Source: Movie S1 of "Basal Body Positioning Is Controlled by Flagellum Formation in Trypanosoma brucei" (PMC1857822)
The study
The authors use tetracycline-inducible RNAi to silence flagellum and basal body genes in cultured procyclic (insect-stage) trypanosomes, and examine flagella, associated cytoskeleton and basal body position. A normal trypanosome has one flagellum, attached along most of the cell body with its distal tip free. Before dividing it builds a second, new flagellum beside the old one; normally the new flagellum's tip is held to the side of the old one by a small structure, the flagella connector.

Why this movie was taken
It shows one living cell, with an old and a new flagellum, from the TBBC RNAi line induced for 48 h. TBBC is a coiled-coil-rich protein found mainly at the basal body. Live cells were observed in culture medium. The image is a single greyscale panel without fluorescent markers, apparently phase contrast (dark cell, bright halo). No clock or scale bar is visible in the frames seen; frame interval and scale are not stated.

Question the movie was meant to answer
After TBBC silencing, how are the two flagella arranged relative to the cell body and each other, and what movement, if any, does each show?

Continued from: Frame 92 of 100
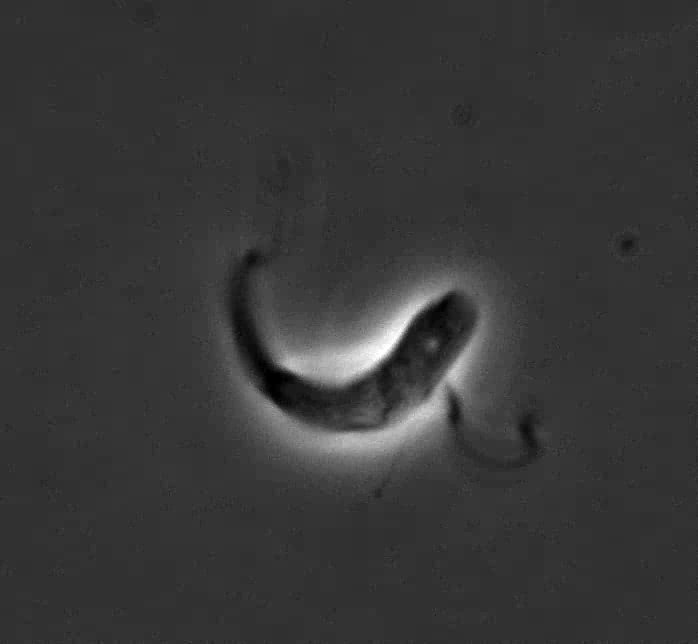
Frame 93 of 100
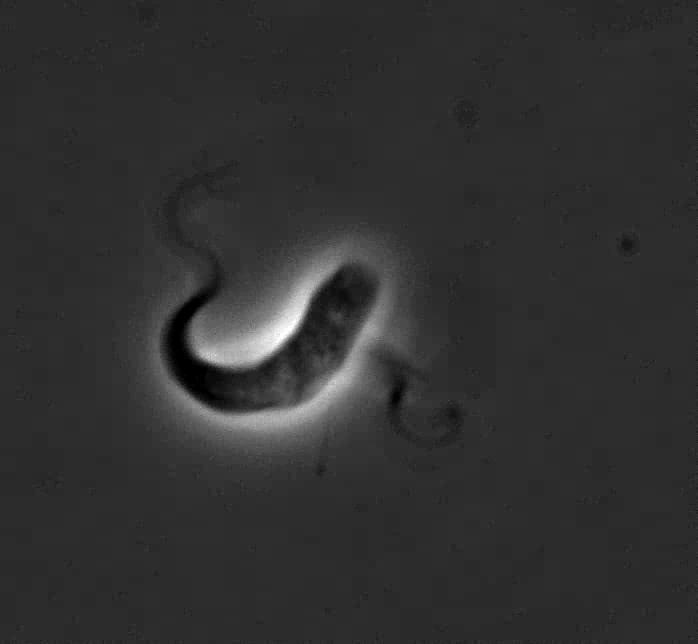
The cell keeps advancing, and over this single step it covers roughly a third of a body length, with the posterior following the anterior while the background specks stay put. The old flagellum is the likeliest motor: its free part comes faintly back into view carrying alternating bends out to the tip, and the thick anterior taper tightens into a hook with it, as expected if axonemal force still reaches the body.

The new flagellum keeps much of its deep U, so this step alone adds little evidence for its own beating. It moves forward somewhat less than the body, and a blurred strand now spans the gap to the flank. It is probably being towed from its base, adding drag, and the lag fits towing better than uniform flow, although tilt could contribute.

A side strand branches near that base, either a defocused fold of the axoneme or stretched pocket membrane. The fine thread's free end lags too, supporting a passive structure. The two flagella remain unconnected.

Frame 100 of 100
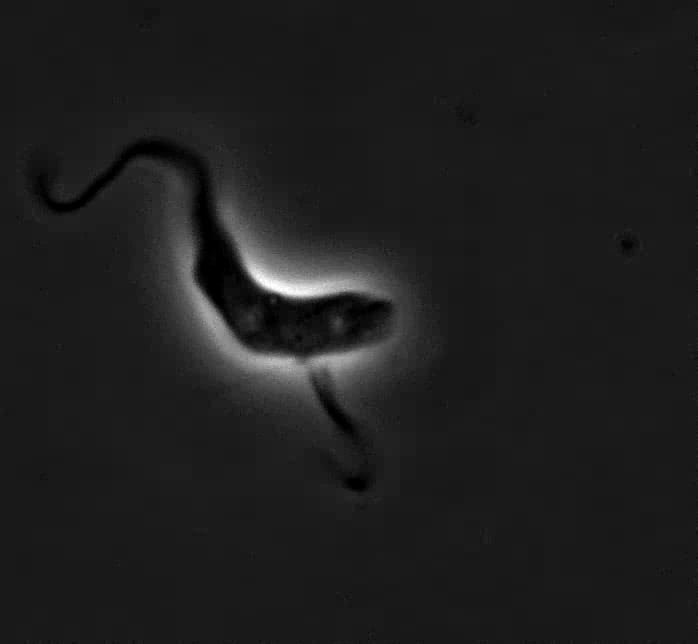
The detached new flagellum is still beating under its own power as the movie ends. It extends rearward, folds sharply toward the anterior, loops beside the flank, then opens almost straight before hooking its tip. The thick body is similarly bent when the flagellum is looped and in the latest frame, so dynein in its own axoneme probably drives this cycle. It remains held only at its exit, with no connection to its partner.

The old flagellum unfolds the anterior hook and sends changing waves into its free tip. A body shoulder appears and softens at the base of the taper as it bends, probably because the attached axoneme flexes or twists the cytoskeleton.

The advance first reverses as body and exit slip rearward, then resumes in an uneven, stop-and-go way, and the cell is still edging forward in the last frames. Progress is therefore intermittent, though its driving force is not measured.

The posterior sharpens to an intact point, with the exit about a third of the body's length in front of it. This cell fits lost attachment and connection with motility preserved, but one cell cannot establish that TBBC loss caused it.

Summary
This dividing-stage procyclic trypanosome runs two motors that are coupled differently to its body. Each axoneme probably bends by dynein-driven microtubule sliding. The old flagellum extends beyond the tapered anterior. The taper bends with it throughout, so an attachment zone probably still transmits its force to the cytoskeleton. The new flagellum is held only where it leaves the flank, about a third of the body's length in front of the posterior tip, and its own tip stays free.

Both flagella are moving by frame 7. The new one's base is clear between frames 7 and 17, and it carries a regular wave by frame 23. Between frames 28 and 54 it sweeps, loops and uncoils while the body at times holds nearly one shape. It is still beating at frame 100. The two beats remain out of step.

The cell makes little lasting progress. It rolls over between frames 6 and 9, and over and back between frames 30 and 37. It drifts sideways around frames 41–54 and 57–64, slips backward around 54–57 and 64–88, advances around 88–93, slips back briefly, then edges forward again to frame 100. Unbalanced thrust is likely, though flow is not fully excluded. Frame interval is unknown, so I cannot give speeds or beat frequency.

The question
The movie answers this clearly for arrangement and the presence of movement, and partly for its mechanics. The old flagellum lies in its normal place, probably attached along the taper, with a free tip. The new one leaves the flank and is otherwise detached from the body and unconnected to its partner (frames 23, 54, 75, 100). In the study's two control movies, by contrast, no flagellum swings free of the flank, and the body margin ripples as flagella beat along it.

Both beat. The new flagellum changes shape while the body barely does (frames 17–18, 37–41, 54–55), which passive dragging does not easily explain. Detached trypanosome flagella also beat in other knockdowns (PMC9536576). Wave direction is unresolved, and attachment-zone structure and the first part of the new flagellum inside its pocket cannot be seen. One induced cell, even beside two control cells, cannot show that TBBC loss caused this.

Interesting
1. The cell alternates between backward slipping and advance (frames 64–100). The detached flagellum may oppose the old one or add drag; alternatively the old flagellum may itself reverse its beat, which can move trypanosomes backward (PMC4640498). I am fairly sure of the movement but unsure of its cause. The control cells stay in place while beating, perhaps held by the glass, so they are no baseline for swimming. High-speed imaging with tracer beads would give wave direction and flow; laser-cutting the new flagellum should restore forward swimming if it opposes thrust.

2. The new flagellum's exit keeps nearly the same distance from the posterior tip, about a third of the body's length, whenever both are clear (frames 15, 37, 98–100). This may be normal for the stage, or its basal body and pocket may be mispositioned. My confidence is low because tilt changes apparent distances. Basal body, kinetoplast and pocket markers could be measured in stage-matched induced and uninduced cells.

3. A fine thread, often tipped by a small knob, points forward from at or just ahead of the new flagellum's exit from frame 3 onward and seems passive (frames 14, 24, 71–78, 91–96). It could be drawn-out membrane, detached attachment-zone material or debris; when flagellum building fails in other mutants, the flagella connector can pull out a thin membrane sleeve (PMC4827413), but whether that applies here is a guess. I am fairly sure it is separate from the axoneme, but not of its identity or exact root. Membrane dye, FAZ1 labelling and correlative electron microscopy would distinguish these.

